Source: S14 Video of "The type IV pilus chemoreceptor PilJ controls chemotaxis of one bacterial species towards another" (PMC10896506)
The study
The authors mutate parts of the Pil-Chp system, including its putative receptor PilJ, and use plate assays, live imaging and single-cell tracking to test pilus-driven (twitching) movement in response to secreted Staphylococcus aureus factors.

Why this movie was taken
It films P. aeruginosa pilJ Q412A,E413A, in which a predicted PilJ methylation site (a glutamine/glutamate pair) is changed to two alanines, in coculture with wild type S. aureus. The species were mixed 1:1 and imaged between a glass coverslip and an agarose pad, 100x phase contrast, single panel, no fluorescent marker. The paper depicts S. aureus as cocci (round cells). Images were taken every 1 s; every 40th is shown, so frames are 40 s apart. The printed clock runs 3:00:00 to 5:32:40 (h:min:s); the caption instead says 3 h of imaging from 2 h postinoculation, so the strain is taken from the caption and file order, and the clock's zero is unsure. Scale bar 10 µm.

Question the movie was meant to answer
How do cells of this mutant move and arrange themselves over time, and does their movement have any directional relation to S. aureus?

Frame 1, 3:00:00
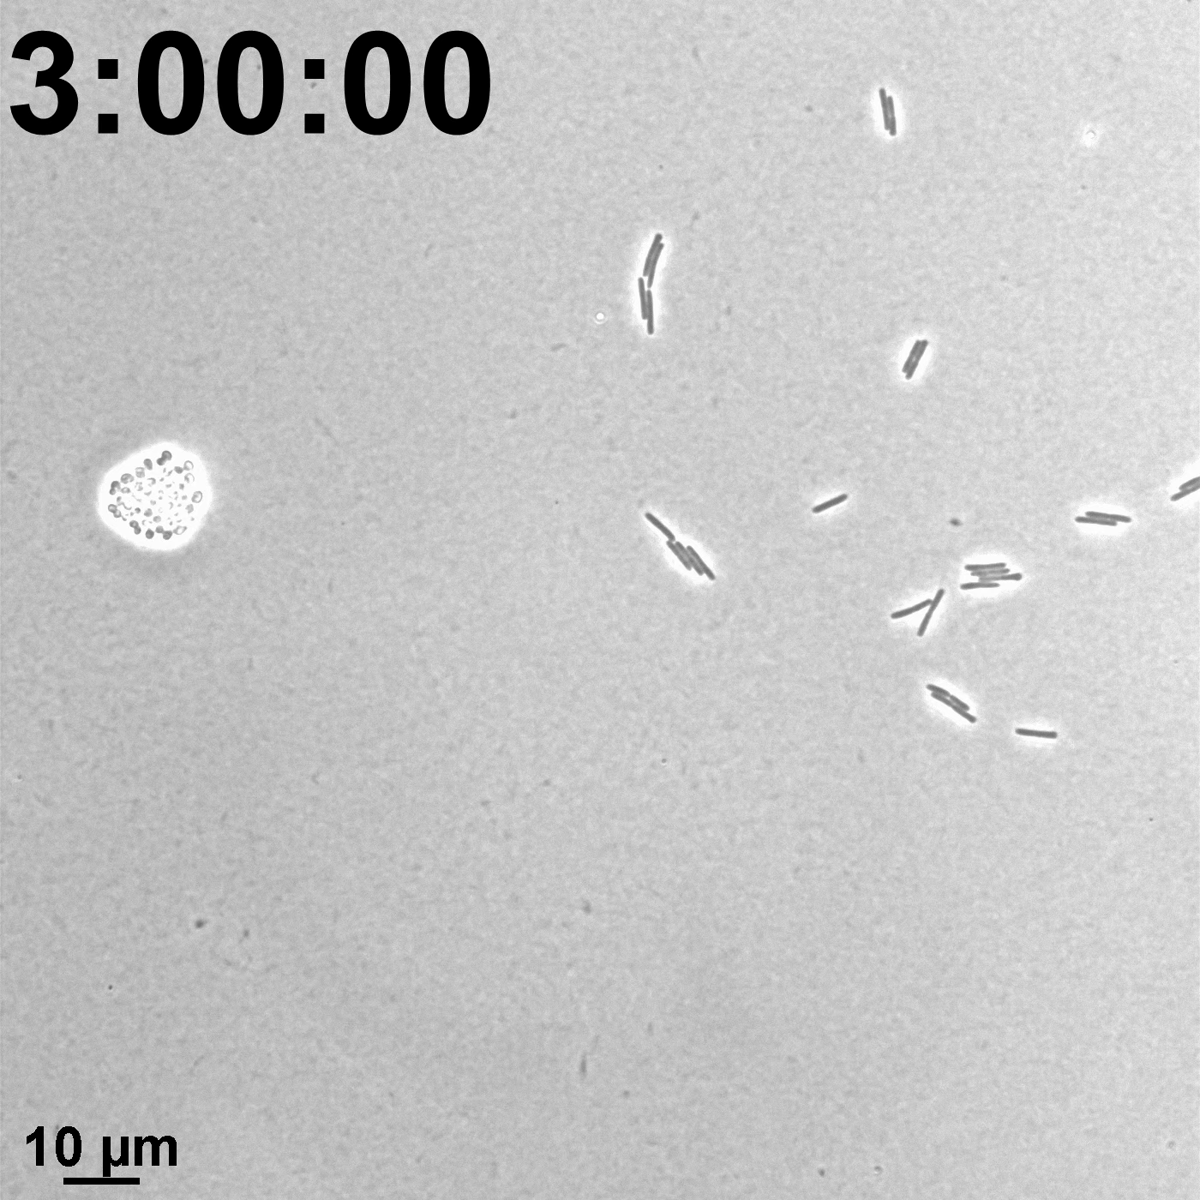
Two species share the thin space under the agarose. The *S. aureus* cocci have grown into one compact colony about 12 µm across, since their daughters stay attached. Some 60 µm or more away, roughly two dozen *P. aeruginosa* rods, each about 5 µm long, lie singly or in side-by-side rafts of two to five. Those rafts are probably recent siblings that have not yet dispersed.

*P. aeruginosa* twitches by extending type IV pili from its poles, attaching them and retracting them to pull itself along. From other work, PilJ feeds signals to the kinase ChpA, which acts through the response regulators PilG and PilH on pilus extension and retraction and on cAMP levels. The methyltransferase PilK and the methylesterase ChpB are thought to tune the receptor so that cells can adapt as a signal changes. Wild-type cells sense secreted *S. aureus* factors, leave their rafts as single cells and move toward the colony. Here two alanines block modification at one predicted site, testing whether directed movement needs it.

For now, no rod touches the colony, and the rods' long axes point in varied directions, with no shared orientation toward it. A few are already solitary, but one frame cannot show whether they are twitching or where they are heading.

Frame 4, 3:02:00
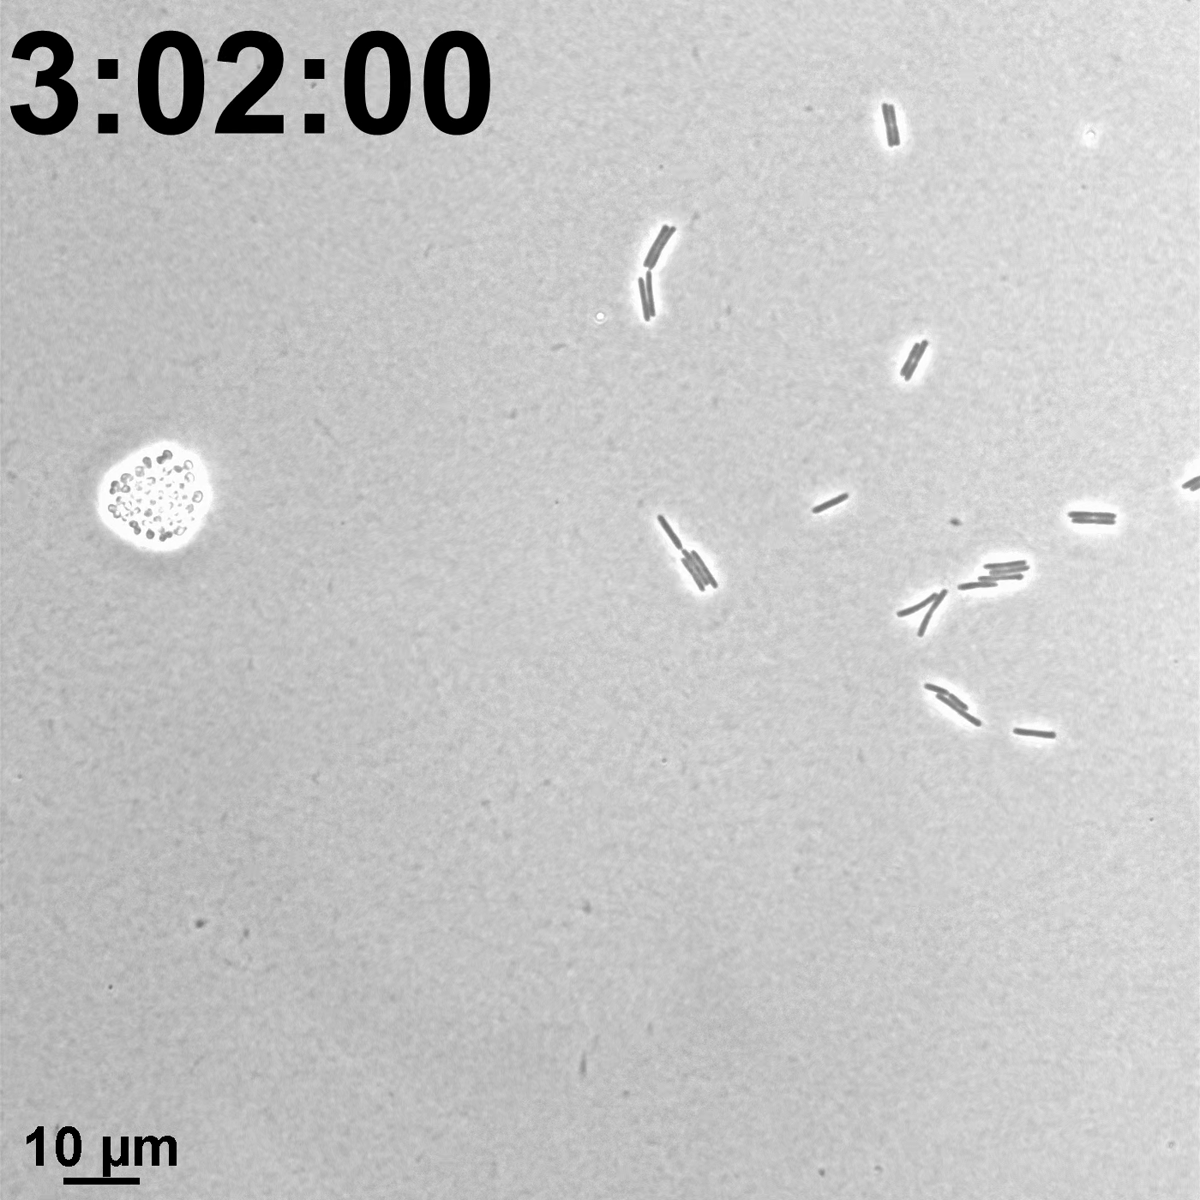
The *P. aeruginosa* rods are moving actively, but mostly by sliding along one another inside their rafts rather than leaving them. In the raft nearest *S. aureus*, three staggered siblings draw level, slip out of step and line up again within two minutes. Growth would add only a few tenths of a micrometre in this time, and the colony stays put, so drift is unlikely too. Type IV pili are the probable motor, pulling briefly and in changing directions on the surface or on neighbouring cells.

Net travel is at most about 2 µm and has no common heading. The raft nearest the colony shifts slightly away from it, one distant pair moves 1–2 µm toward it, and another pair slides partly out of the field on the far side. The larger raft stretches as its members slip apart, while the solitary rods barely move. The mutant can therefore move, but two minutes is too short to judge whether it has lost directional bias.

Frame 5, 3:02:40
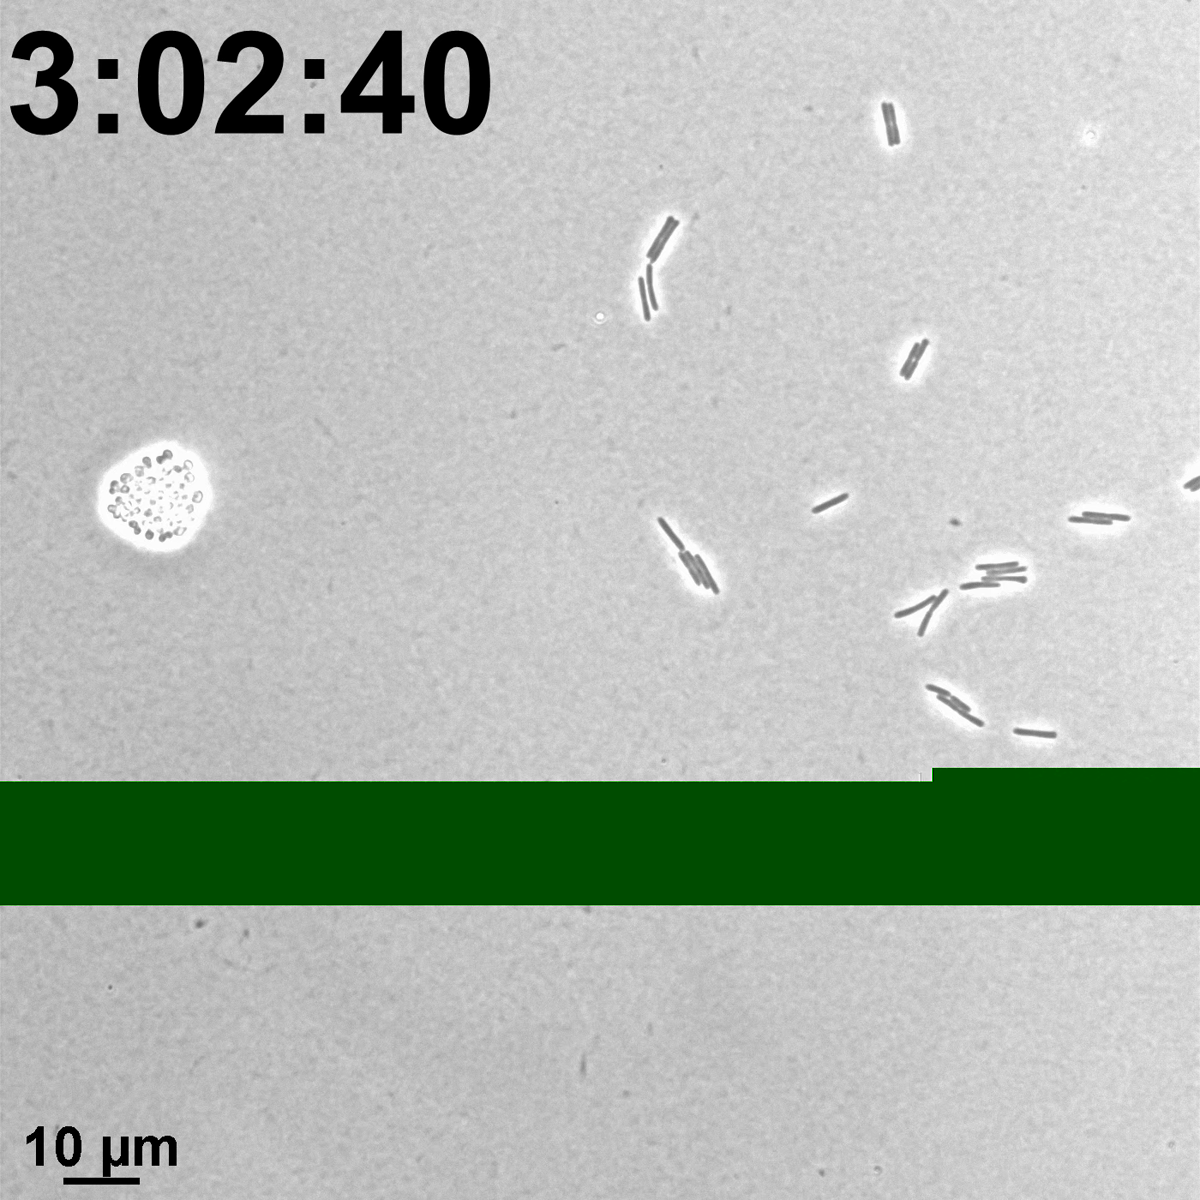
Individual *P. aeruginosa* rods keep sliding past their siblings, and touching neighbours often move independently. In the side-by-side pair farthest from *S. aureus*, one rod slips about 1.7 µm along its partner, away from the colony, while the partner stays in place. In the four-rod raft, the outermost cell shifts about 1 µm toward the colony and at least one sibling edges the other way. Touching siblings must experience almost the same level of any secreted factor, so these opposed moves suggest that each cell's own pilus activity, rather than a shared cue, sets direction over this interval.

In the raft at an angle above the colony's level, the upper pair advances about 1 µm and one lower rod follows, bending slightly, as if pulled or held by its neighbours. Known pilus retractions run at roughly 0.5–1 µm/s, so a few short pulls would probably suffice. The solitary rods hardly move, and no cell leaves its raft. The blanked band covers ground that was cell-free 40 s earlier.

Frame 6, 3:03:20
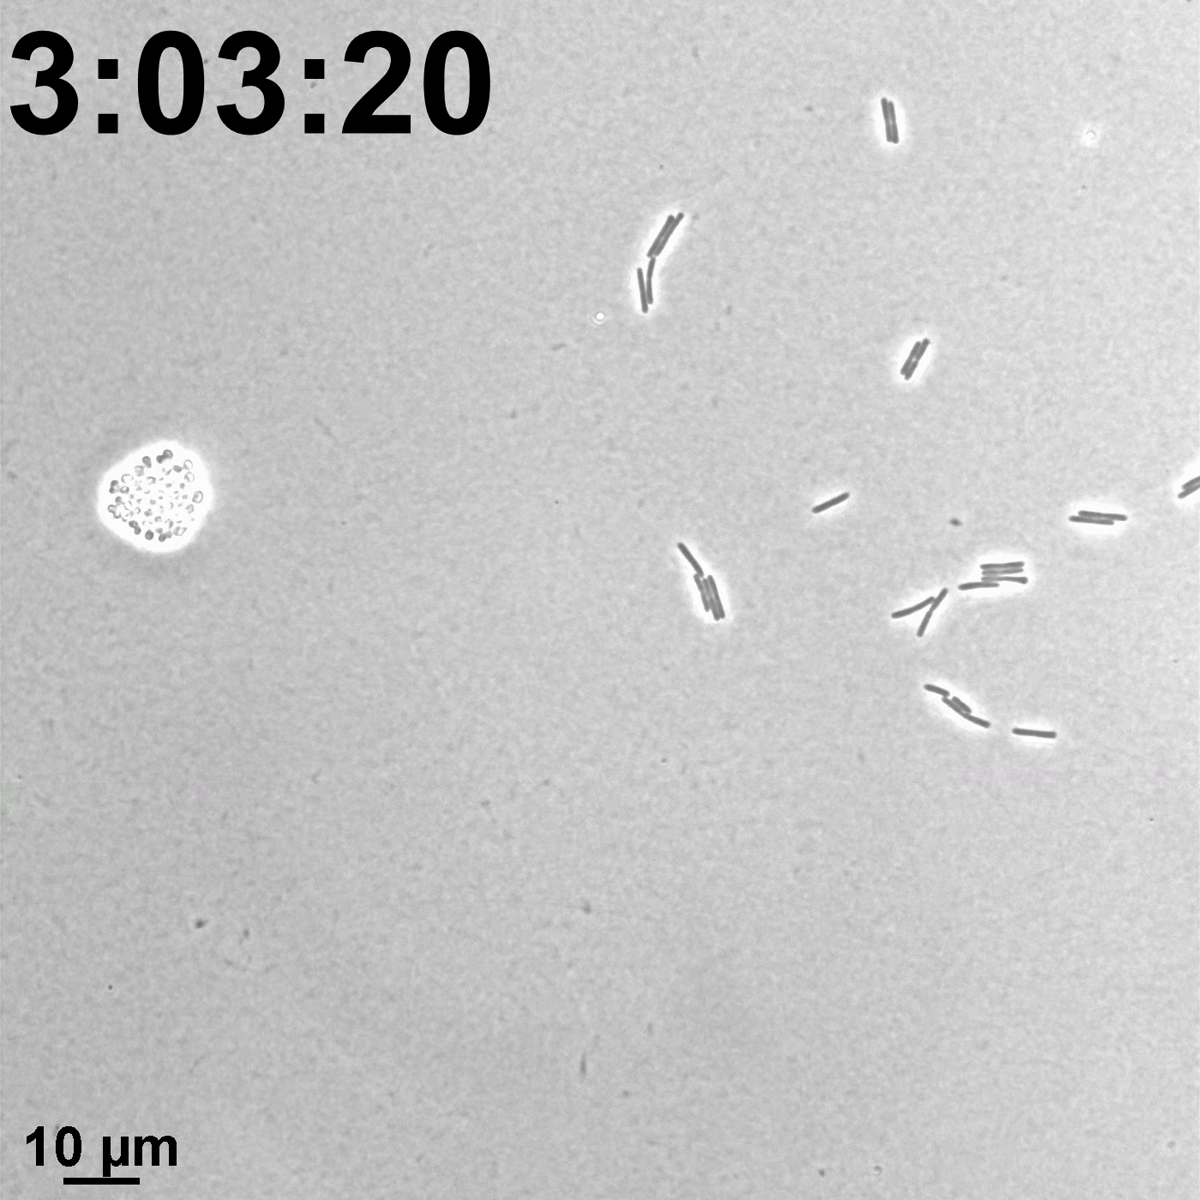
The *P. aeruginosa* raft nearest *S. aureus* makes the first clear group move, and it is not toward the colony. All four rods travel about 4 µm, nearly a cell length, along the raft's long axis. The group turns slightly and ends roughly 2 µm farther from the cocci. Three side-by-side siblings lead, and the fourth follows with its end still touching theirs. The neighbouring solitary rod and the colony stay put, so drift cannot explain this. Pili at the leading poles probably pull the group, while cell contact tows the trailing rod. The average, about 0.1 µm/s, suggests intermittent or opposed retractions.

Elsewhere, the siblings mostly reshuffle: the four-rod raft's upper cells slide level, the far pair reduces its stagger, and the lower raft stretches by about 1 µm. The mutant can thus cover distance together without dispersing, but a single outward run does not show repulsion or lost directional sensing.

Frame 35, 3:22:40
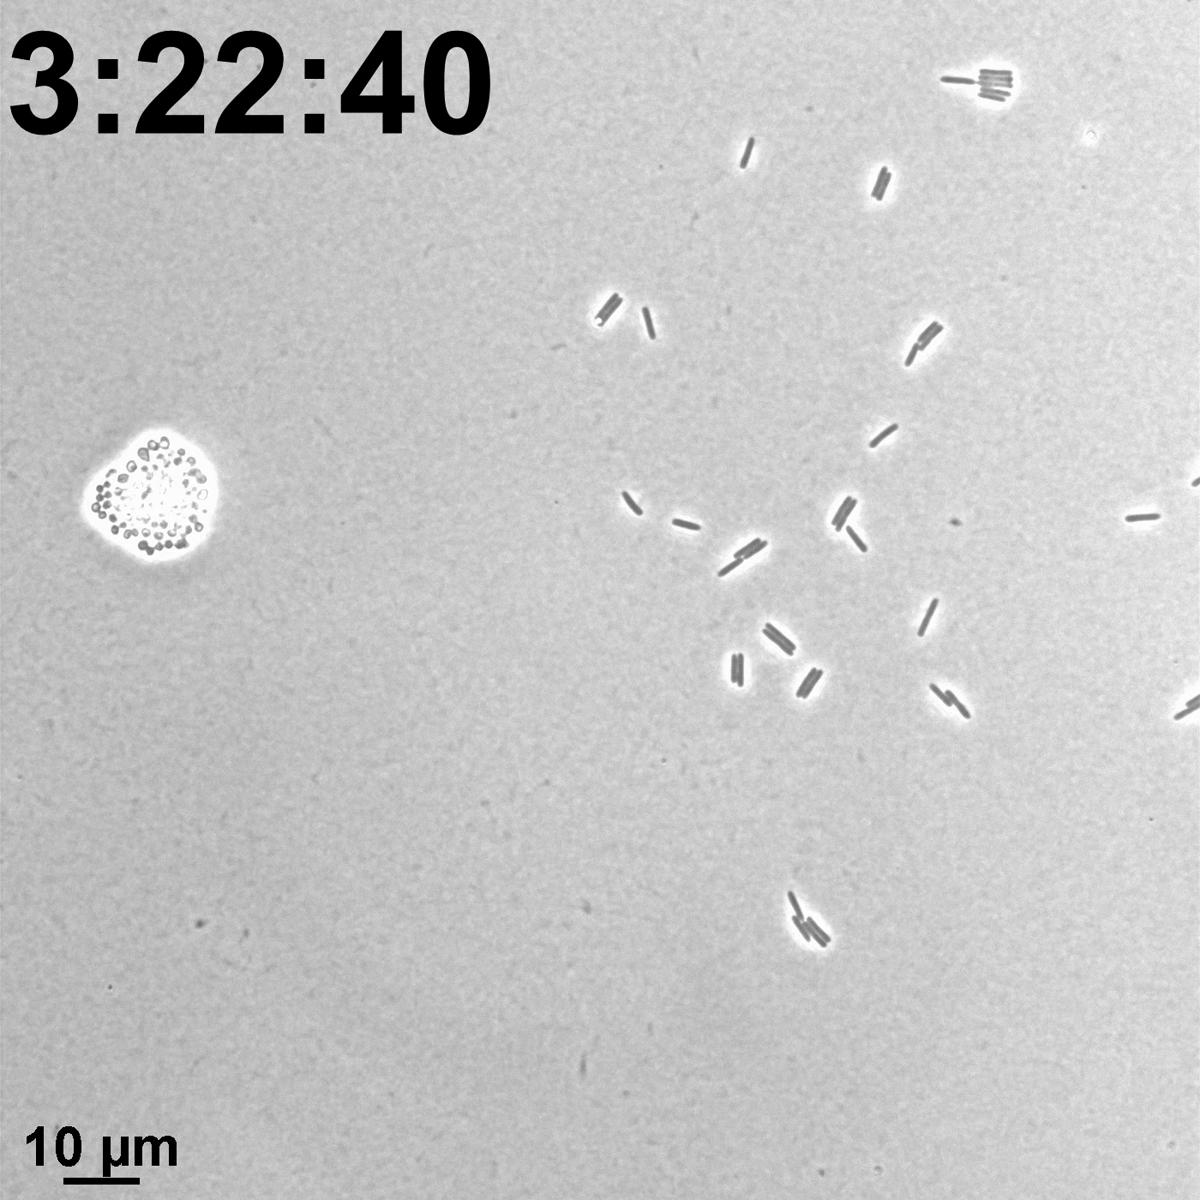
The *P. aeruginosa* mutant is now growing, dividing and breaking up its rafts. Over 19 min, shorter daughters appear, and most cells are single or in groups of two or three. Blocking this site therefore prevents neither twitching nor dispersal.

The cells take no common direction. In the raft nearest *S. aureus*, the trailing rod separates early and moves about 8 µm toward the colony, so any towing was brief. It then stalls and apparently divides into two daughters, which separate. Its former raft-mates travel the opposite way, and most end about 30 µm farther from the cocci. Part of the upper raft also heads away, while a pair from the lower raft advances about 20 µm toward the colony, and a solitary rod moves some 12 µm closer before pausing.

Since siblings diverge, local pilus pulling probably dominates, although a weak bias could be hidden. The *S. aureus* colony covers roughly 40% more area as its daughters stay attached, so it remains a plausible source of secreted factors, but no rod has come within about 50 µm of its edge.

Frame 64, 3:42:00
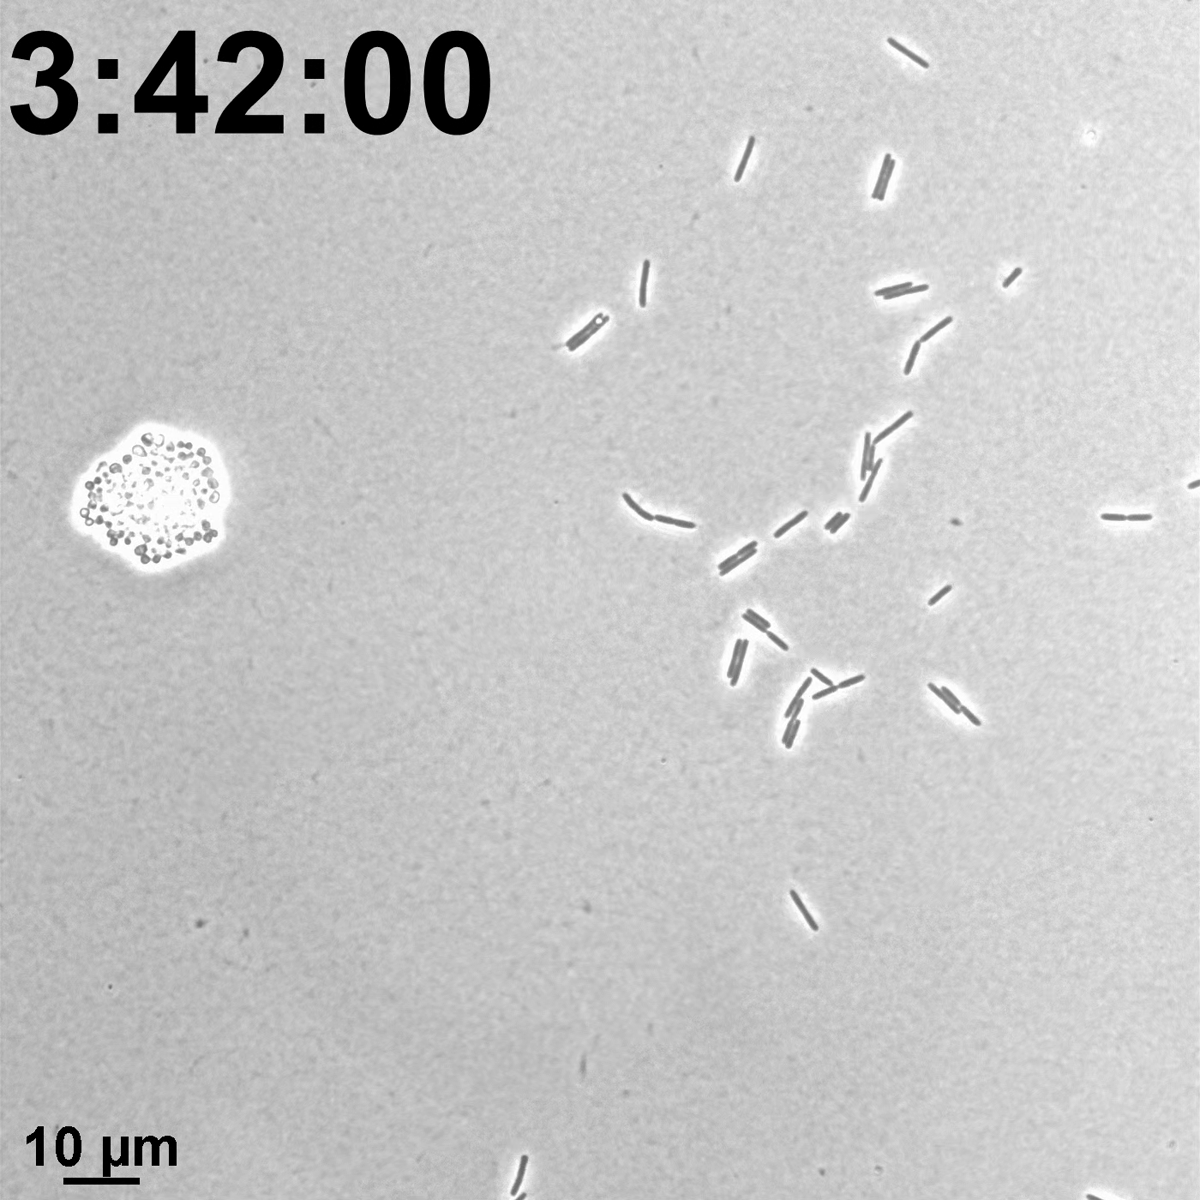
Most *P. aeruginosa* rods now grow nearly in place while a minority twitch far, so this mutant's motility varies greatly between cells. A nearly stationary solitary rod in the upper group lengthens from about 4 to 6 µm, and a rod far from the colony constricts into two end-to-end daughters. Low displacement therefore does not mean poor health.

The movers share no heading. Three siblings leave the lowest raft side by side and travel about 50 µm away from *S. aureus* to the field edge, leaving one raft-mate behind. Their persistence suggests sustained pulling from the same end. The upper raft splits: one subgroup exits on the far side, while a pair first moves outward, then curves back and ends roughly 20 µm closer to the colony. That turn could be a response, but equally a chance change in which pole or pili pull.

The *S. aureus* colony spreads by roughly a third, yet the nearest pair advances only about 4 µm, then stalls more than 45 µm from its edge.

